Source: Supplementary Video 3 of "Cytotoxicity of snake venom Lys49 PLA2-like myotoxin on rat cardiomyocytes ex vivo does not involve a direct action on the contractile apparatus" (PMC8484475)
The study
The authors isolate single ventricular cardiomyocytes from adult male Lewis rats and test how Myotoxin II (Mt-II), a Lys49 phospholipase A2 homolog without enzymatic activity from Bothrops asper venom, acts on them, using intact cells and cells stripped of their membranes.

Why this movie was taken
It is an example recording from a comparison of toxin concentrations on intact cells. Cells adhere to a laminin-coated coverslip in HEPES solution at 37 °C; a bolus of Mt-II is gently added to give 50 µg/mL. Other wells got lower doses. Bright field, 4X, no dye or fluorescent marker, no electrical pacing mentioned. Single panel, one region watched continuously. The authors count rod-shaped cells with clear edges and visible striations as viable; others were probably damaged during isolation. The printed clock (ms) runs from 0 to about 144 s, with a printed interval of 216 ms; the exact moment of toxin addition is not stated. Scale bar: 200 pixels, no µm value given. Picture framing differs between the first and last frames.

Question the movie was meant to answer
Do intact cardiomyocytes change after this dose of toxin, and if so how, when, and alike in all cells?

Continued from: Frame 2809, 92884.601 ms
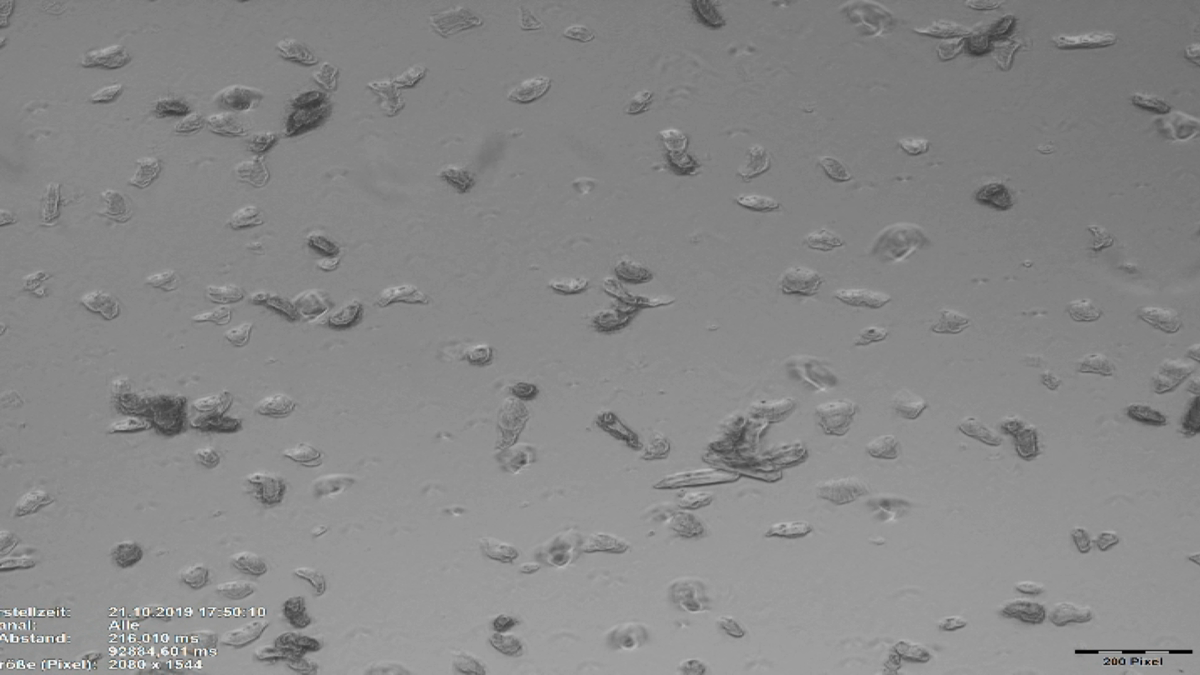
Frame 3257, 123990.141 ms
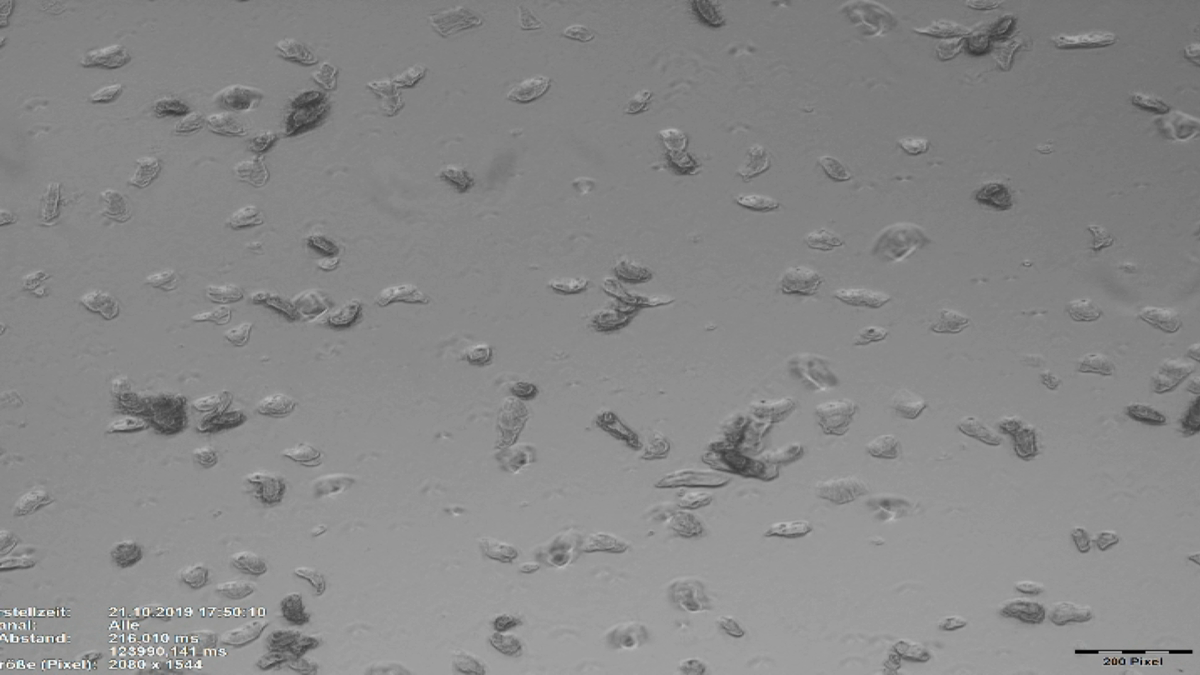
The last intact cardiomyocytes are now yielding singly, with long gaps between them. The collapse at the base of the lower central clump is the one seen in the first pass, and up to 124 s its dense core stays compact while neighbouring parts of the clump still twitch. Beyond 101 s the record is new: the lowest long cell of that clump keeps its length to about 120 s, then the end that touched the clump draws back and blunts, and by 124 s the cell is about an eighth shorter, with its outer tip still anchored. That is probably the start of its own hypercontracture, though partial shortening from weaker myofibrils is possible.

It lags its touching neighbour by some 20 s, far longer than a single collapse takes. Prompt spread through gap junctions therefore looks unlikely here; gradual toxin damage, with each sarcolemma failing when calcium entry overwhelms removal, fits better. Shortening from the contact end leaves room for slower local injury.

The compact bottom-left mass shifts and opens slightly at about 108 to 110 s without regaining rod shape, probably as contacts within it give way. The dense body beside the left bundle jerks repeatedly, so even a collapsed group may retain some contractile activity or be tugged by an attached cell. The upper-right lone rod still keeps its length without moving, and no compact cell becomes a rod again.

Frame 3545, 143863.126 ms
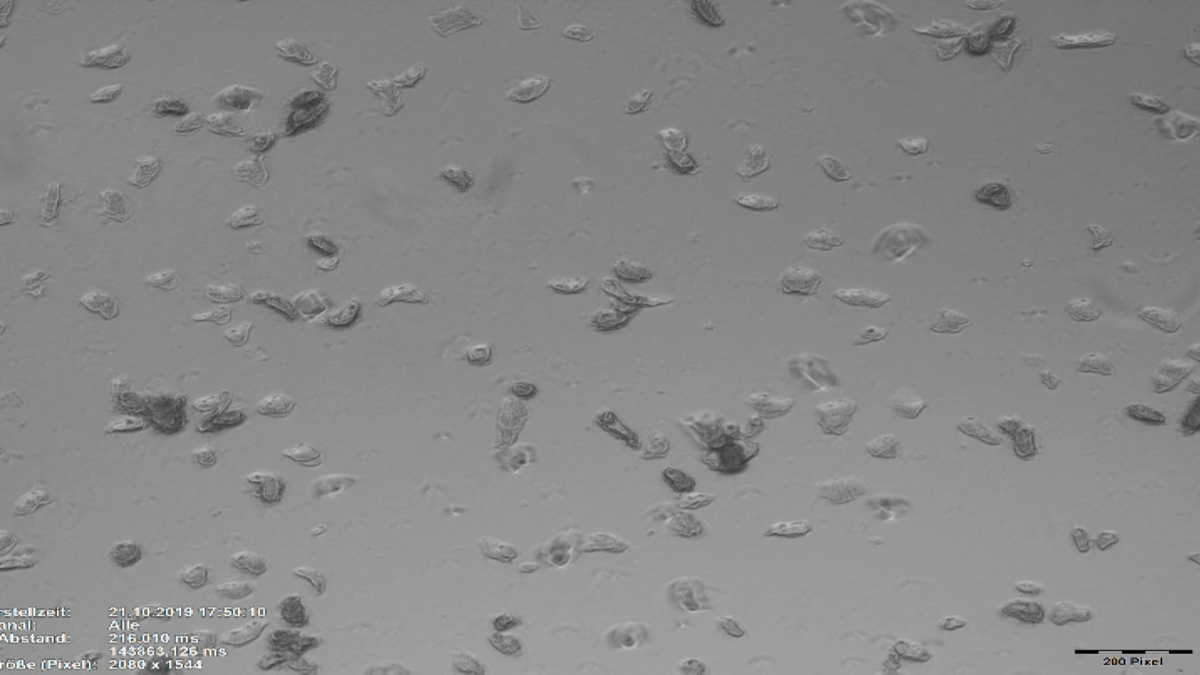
The lowest long cell of the lower central clump completes its hypercontracture, confirming that its blunting at 124 s was the start. It is at about three quarters of its length by 127 s and two thirds by 130 s, its outer tip lets go at about 131 s, and it is a compact, dense body by 134 s. From first retraction this takes some 13 s, so the two-to-three-second collapse seen in its neighbour is not universal. Slower calcium entry, stronger calcium removal or developing rigor could each explain that pace.

The clump itself draws in from about 127 s, swings upright from about 131 s and goes partly out of focus to about 140 s, as it probably lifts off the laminin and turns. It then settles as a rearranged mass around a rounder, denser core, while the cell on its upper side stays behind. Contracting myofibrils have probably overcome weak adhesions there, though fluid movement could help.

The dense body beside the left bundle still jerks now and then, but no collapsed cell becomes a rod again. The upper-right lone rod keeps its length to the end and has never twitched, which suggests a cell that cannot contract rather than one that resists the toxin. Over 144 s, most long cells collapse at staggered times; without an untreated comparison, shape alone cannot prove Mt-II caused each one.

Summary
A cardiomyocyte stays long while its sarcolemma keeps calcium out and ATP lets myosin release actin. At clock zero a minority of cells are long; most are already short, probably from isolation, and one central rod is already starting to contract. Long cells then hypercontract irreversibly into compact, dense bodies, lone rods ending at some 40 to 60% of their length. The central, thin and slanted rods and the left bundle collapse within about 31 s, the right-edge, top-edge and lower-left rods by about 45 s. Through the pause that follows, rods in the lower central clump and bottom-left cluster twitch and relax. The bottom-left rods become more restless and collapse at 81 to 87 s, a cell in the clump at about 97 to 100 s, and the lowest cell of that clump between about 121 and 134 s. The clump then lifts and rearranges, and the upper-right lone rod still holds its length at 144 s without ever moving. Mt-II probably makes sarcolemmas leak calcium until removal fails; in other work it raises calcium in rat cardiomyocytes without acting on the contractile apparatus of skinned cells (PMC10499977). Neither calcium nor leak is measured here, and rigor remains possible, though less likely in cells that relax until seconds before collapse. The second pass, to 101 s, replays the first.

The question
Mostly answered for shape. Intact-looking cardiomyocytes clearly change: most long cells hypercontract and none regains its rod shape, as the frames at 0, 92.9 and 143.9 s show. The response is uneven in time, from the first seconds to 134 s on the clock, with no spatial front, and in outcome, since some cells twitch first, the upper-right rod keeps its length and already short cells barely change. Individual collapses take from two or three seconds to about 13 s. Delay after toxin is unknown because the moment of addition is not stated. This movie alone has no untreated cells, other doses or viability dye. In the authors' companion recording at 25 µg/mL, the long cells keep their length to 144 s on its clock, which supports a dose effect; their myosin-inhibitor recording shows that the collapse needs working myosin. Death is not established.

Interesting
1. Onset varies by about two minutes, while most collapses take seconds, and some cells twitch beforehand, the bottom-left rods increasingly so. This could mean a threshold in calcium load. The timing is firm, the mechanism a guess, though another viper phospholipase A2 also gives calcium fluctuations and contractions before hypercontracture (PMC13705572). Test: image a calcium indicator and an impermeant dye in each cell, with a toxin-free baseline, with and without external calcium.

2. Touching long cells need not fail together: in the lower central clump, the lowest cell outlasts its neighbour by some 20 s. Injury probably does not spread promptly through gap junctions, though these contacts may be uncoupled. Moderately sure. Test: map coupling by dye transfer, then damage one cell with a laser or apply toxin to it locally.

3. The two kinds of holdout differ. Rods in the clump and bottom-left cluster twitch, so they can contract and relax; the upper-right rod never moves. It is more likely unable to contract than protected, but lower toxin binding is not excluded. Test: pace cells beforehand to check contractility, add a permeability dye, and permeabilise holdouts afterwards in calcium and ATP.

